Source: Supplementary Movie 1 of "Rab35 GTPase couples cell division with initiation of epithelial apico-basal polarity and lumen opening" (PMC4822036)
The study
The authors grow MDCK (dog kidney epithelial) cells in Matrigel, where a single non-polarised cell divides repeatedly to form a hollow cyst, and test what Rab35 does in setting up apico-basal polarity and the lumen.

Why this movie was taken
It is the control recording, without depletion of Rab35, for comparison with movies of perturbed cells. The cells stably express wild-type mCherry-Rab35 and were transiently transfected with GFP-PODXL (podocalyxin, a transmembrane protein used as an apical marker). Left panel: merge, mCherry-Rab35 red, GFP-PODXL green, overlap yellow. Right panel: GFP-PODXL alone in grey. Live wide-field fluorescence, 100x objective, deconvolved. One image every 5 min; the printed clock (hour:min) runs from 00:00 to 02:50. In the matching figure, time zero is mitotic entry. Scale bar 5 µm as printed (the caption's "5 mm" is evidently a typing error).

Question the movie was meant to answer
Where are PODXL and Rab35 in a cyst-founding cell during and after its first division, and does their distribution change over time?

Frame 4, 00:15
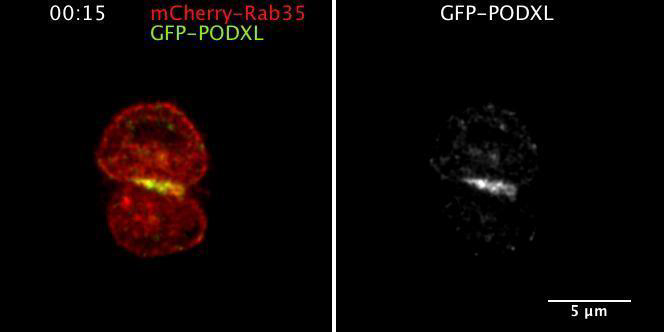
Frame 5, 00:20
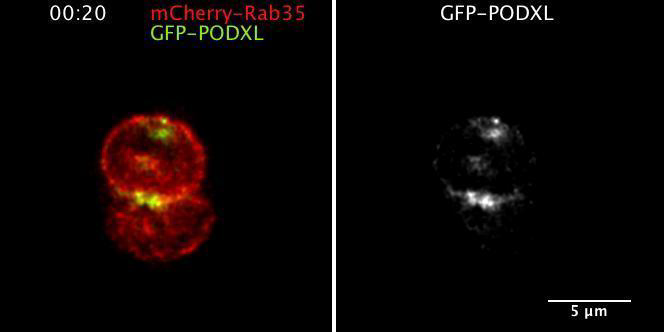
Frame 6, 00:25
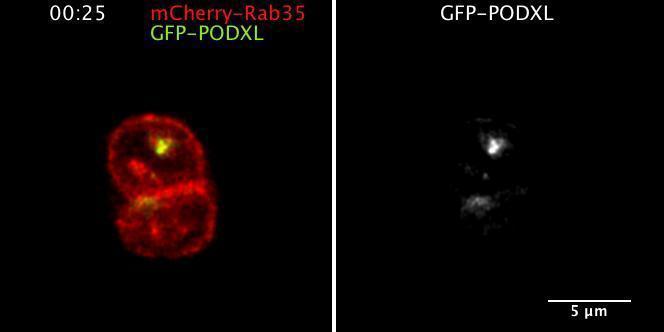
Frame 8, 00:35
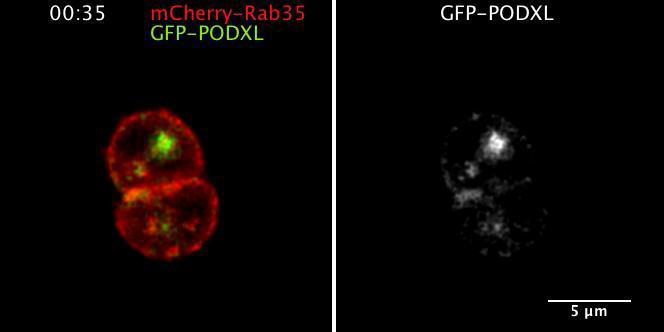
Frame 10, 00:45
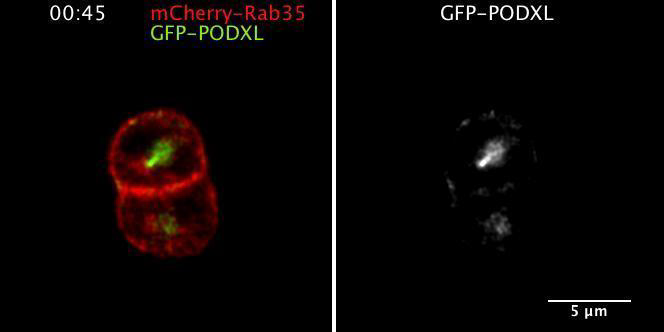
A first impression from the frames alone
The second PODXL focus appears on the same side of the contact where the last of the first PODXL band had lingered. Seen: the band is roughly central at 00:15, lies toward one side at 00:20, and its residue sits at that end of the contact from 00:25 to 00:40. PODXL returns at 01:20-01:35 about a quarter to a third of the way in from that same end. Inference: the dismantled first site may leave a positional memory, such as an eccentrically drifting midbody or a retained local Rab35-GTP or lipid domain, so the two PODXL arrivals may be linked. The contact tilts between frames and only one plane is seen, so the match could be chance (about one in two for side alone).

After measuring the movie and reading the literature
Apical patch appears where an earlier band faded
In the one dividing kidney cell that could be measured, an apical protein that briefly marked the new cell-cell border faded mainly on one side and came back on that same side about 45 minutes later, a match that chance alone could give and whose cause was not tested.

The tests that would decide this, a bridge marker, 3D stacks and many doublets, cannot be run on these files. What follows is one cell: 1 of 1 patch-forming doublet measured.

When this founding cell divides, podocalyxin (PODXL) reaches the new daughter-daughter contact twice. I measured where, from the left edge (0) to the right edge (1) of the Rab35-labelled contact. The first band is central at 0:15 (0.53). It shifts left: 0.41 at 0:20, 0.32 at 0:25, 0.22 at 0:30, 0.23 at 0:35. It then thins along the contact and is near zero from 0:55 to 1:20. A new focus rises from 1:20 to 1:35 at 0.31-0.33 and later widens towards the middle. The same-side statement is right in this cell. "Residue at that end until 0:40" is right only to about 0:35.

Several measurements speak against a meaningful link. Side alone is one in two. Sliding the later focus along the contact, 12% of positions overlap the pooled 0:25-0:35 residue as well as the real one. The focus is about a tenth of the contact inward from the 0:30-0:35 residue, and the last faint traces, at 0:55 and 1:10, lie in the other half. The contact tilts by about 36 degrees early on and the daughters realign; rotation about the division axis is invisible. Grey levels look rescaled in every frame, which affects brightness, not position.

The simplest account, inferred and not tested, is an off-centre cytokinetic bridge that carries furrow PODXL to one side and later serves as the docking site. The paper puts Rab35 capture at the bridge, and other work links lateral bridges or midbodies to lateral lumen sites. One Rab35-depleted cell also shows an early shift of PODXL towards one edge (0.71 to 0.91), though its last points may be outer membrane, and no patch follows. I give this account about 50% and coincidence about 40%.

A mark left by the band itself is not needed. In the gap, Rab35 forms a broad plateau over 0.3-0.6, highest at 0.6 and dimmer at the right end; total Rab35 does not report its active form. The focus does not lie opposite the recycling clouds, which project near 0.5.

The paper does not describe the first band in the text I read. Fig. 4c skips the frames in which it is bright, though its 0:35 panel shows the residue. The second control cell, in Supplementary Fig. 3a, shows no bright focal band at 0:20. Nearest opened paper: PMC5117205, on midbody position and patch position in MDCK cysts. What is left as new is the same-side pairing, in one cell.

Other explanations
1. Coincidence (about 40%). For: one in two by side, 12% by pooled overlap, n = 1, and the match depends on the time chosen (0.32 at 0:25, 0.22 at 0:30, 0.52 at 0:50). Against: nothing decisive.
2. Local memory left by the first band itself, such as Rab35-GTP or lipid (about 5%). For: order and side; gap Rab35 is dimmer at the right end (0.71-0.77 of mean at 0.8-0.9) than at the left (0.95-0.96 at 0.1-0.2). Against: contact PODXL is 0-11 of 255 in the gap, and Rab35 at 0:55-1:20 is a broad plateau over 0.3-0.6 (1.11-1.21), highest at 0.6, with no peak peculiar to 0.3. Total Rab35 does not report Rab35-GTP, so this is not excluded.
3. The focus forms where the recycling compartments face the contact (under 5% as sole cause). Against: the PODXL clouds project to 0.45-0.51 (upper) and 0.48-0.58 (lower) during 1:00-1:45, not 0.32.
4. Out-of-plane rotation creating or hiding the match: cannot be excluded or given a number. Per-frame display rescaling changes brightness, not position.

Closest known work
Nearest opened: PMC5117205 (passages opened): live YFP-MKLP1 in MDCK cysts shows patches forming around the post-mitotic midbody, central in C104S cysts, lateral with PRL-3. Same landmark idea; no early podocalyxin phase in the passages read.
PMC5715026 (passages opened): in two-cell LLC-PK1 cultures, lateral lumen site/PODXL correlates with a lateral bridge after asymmetric furrowing. Same principle; the lumen cultures are perturbed end points, with no first band described in the passages read.
PMC4976216 (passages opened): cingulin gathers at the telophase midbody and gp135 endosomes go to the midbody AMIS.
PMC13547361 (passages opened): the midbody marks the lumen site where precursor organelles fuse.
PMC11609601 (opened): no match for the furrow and midbody terms searched.
PMC9753465 (abstract in search only): division-independent, cadherin-based AMIS localisation. PMC7062744 (abstract in search only): bridges as landmark in zebrafish.
PMC2777096 (Crumbs3 in cytokinesis) could not be opened and could hold a closer precedent.
Left as new: only the same-side pairing of an early PODXL band and the later patch, in one cell.

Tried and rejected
The first automatic contact fit crashed on a frame with no contact PODXL; refitted with a bowed line. A persistent Rab35 hot spot at 0.3 in the gap was sought and not found; the plateau is highest at 0.6. The idea that the focus lies opposite the recycling clouds was tested and not supported. Movies 2 and 3 were examined as repeats: neither forms a correct patch. Exact-position memory was rejected as a claim because the residue travels, spreads and leaves its last traces on the other half.

